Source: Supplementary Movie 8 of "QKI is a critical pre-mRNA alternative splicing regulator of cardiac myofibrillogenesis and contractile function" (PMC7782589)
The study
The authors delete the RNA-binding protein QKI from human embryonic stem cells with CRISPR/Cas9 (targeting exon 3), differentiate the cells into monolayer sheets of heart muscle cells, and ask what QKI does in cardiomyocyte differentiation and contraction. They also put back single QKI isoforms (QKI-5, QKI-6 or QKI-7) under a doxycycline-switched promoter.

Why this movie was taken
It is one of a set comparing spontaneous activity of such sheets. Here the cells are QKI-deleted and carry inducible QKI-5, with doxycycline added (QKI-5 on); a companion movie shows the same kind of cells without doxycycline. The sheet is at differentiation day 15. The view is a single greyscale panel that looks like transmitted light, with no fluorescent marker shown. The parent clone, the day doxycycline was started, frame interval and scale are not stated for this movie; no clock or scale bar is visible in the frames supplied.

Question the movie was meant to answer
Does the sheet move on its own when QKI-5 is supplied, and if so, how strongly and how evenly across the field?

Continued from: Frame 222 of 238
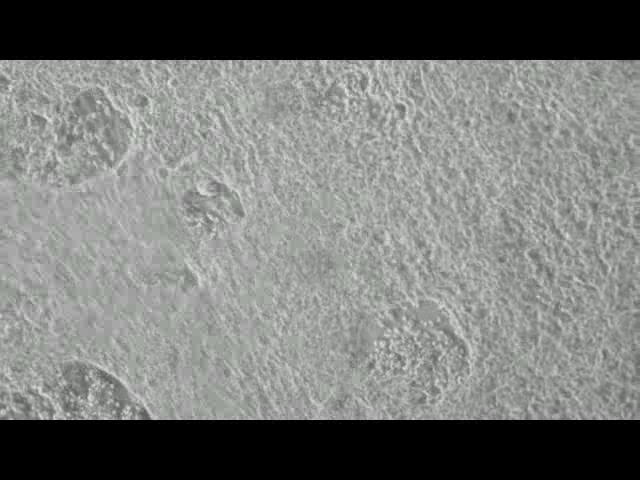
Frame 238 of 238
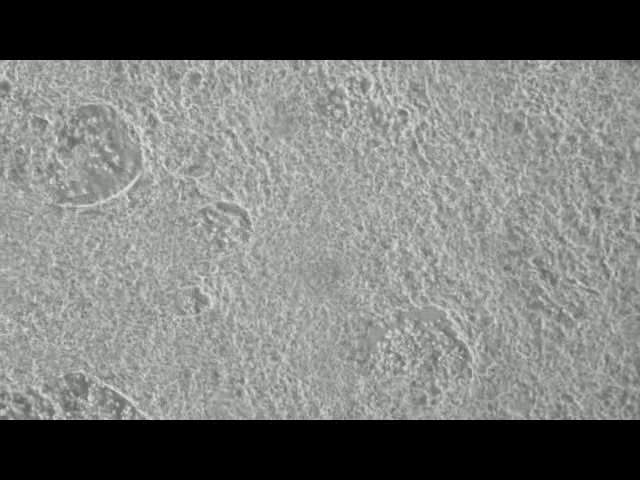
The sheet completes its last strong twitch, rests, and ends the movie starting the next inward phase. The twitch peaks near frame 223; at 225 cells are still partly shortened, with the middle opening flattened. Tissue moves back through 228 and nearly stops at 230–233, with the smallest opening compact again. By 235 the left-hand tissue is moving toward the sheet's centre, and by 238 it has gone farther, narrowing the middle opening and re-forming the curved fold.

The inward phase again starts about 12–13 frames after the jump, near mid-cycle, and again follows a rest. This fixed lag suggests linked activation of the regions, through one two-phase contraction, alternating routes or coupled sources, but contrast alone cannot show how excitation travels.

QKI-5-supplied tissue therefore moves spontaneously, with recurring twitches about 25–26 frames apart and no visible fading. The sheet around the lower-right opening takes part in this twitch at about 60% of the left-hand displacement, peaking within about a frame, so the field beats nearly together but with graded amplitude. Contraction and calcium cycling probably remain functional, but force is unmeasured, and crediting QKI-5 requires the no-doxycycline companion.

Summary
A cardiomyocyte sheet beats when spontaneously depolarising cells excite coupled neighbours, calcium engages myosin, and junctions transmit the pull. Calcium clearance and elastic recoil then restore length. None of these molecular steps is visible here; they are known from other work.

The sheet moved throughout, in a repeating two-part cycle. The inward phase moved tissue around the left-hand openings toward the sheet's centre (peaking near frames 9, 34, 59, 85, 111, 136, 162, 187, 212) and returned slowly. A strong phase then jumped toward the upper-left corner within one to three frames (starting near 17, 42, 68, 93, 119, 145, 170, 196, 222), held briefly and relaxed over several frames, and a short rest followed. Nine strong twitches repeat every 25–26 frames (mean 25.6), and their size does not fade. Displacement is graded: in the strong phase the sheet around the lower-right opening moves about 60% as far as the left-hand tissue, and the far right about 30%. Which cells pull in each phase remains uncertain.

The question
The sheet moves on its own with QKI-5 supplied: frames 17–25 show one full twitch, recurring regularly to the end. It moves nearly together: most regions follow the same waveform within about a frame. Its amplitude is uneven, as above. Strength is answered only relatively, because scale, frame interval and force are not given. In the no-doxycycline companion, tracked patches move about a pixel or less, against roughly 11 to 30 for sheet patches here, and peak at more scattered times; magnifications are assumed equal. Sheets given QKI-6 or QKI-7 with doxycycline also move only a few pixels at most, so doxycycline alone is an unlikely explanation, while the unedited sheet moves even more than this one. This supports QKI-5 restoring strong, coordinated beating. In other work, extra QKI-5 increased contractility of neonatal cardiomyocytes (PMC10202634). These are single representative fields, so replicates with measured frame rate and force are still needed.

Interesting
First, each cycle has two displacements in different directions. The inward phase runs straight into the jump, and the rest comes only after the strong twitch, which suggests one long contraction with two mechanical phases. During the inward phase the tissue between the left and lower right shortens by about 2%; at the jump it is stretched by about 1%. On rigid plastic, other human heart-cell monolayers show such multiphasic motion despite alike action potentials, as stronger cells stretch weaker ones (PMC9299844). Alternating routes, coupled sources or a true beat twice as fast remain possible. Voltage or calcium mapping, and the same cells on a soft gel, would separate these.

Second, the rims of the lower-left, lower-right and largest openings slide at every strong twitch, while most of what lies inside stays almost still. This rules out stage motion and suggests the sheet's edges slide over the dish, weakly anchored. I am fairly sure of the sliding, less of the anchoring; adhesion staining and side-view imaging would test it.

Third, the motion falls off toward the right-hand side, most of all at the far right. That side may hold fewer cardiomyocytes, uneven QKI-5, poorer coupling or firmer attachment, or may simply lie far from the tissue that pulls hardest. The gradient is clear, the reason a guess. Staining the same field for troponin, QKI-5 and connexin-43, plus traction-force mapping, would distinguish them.

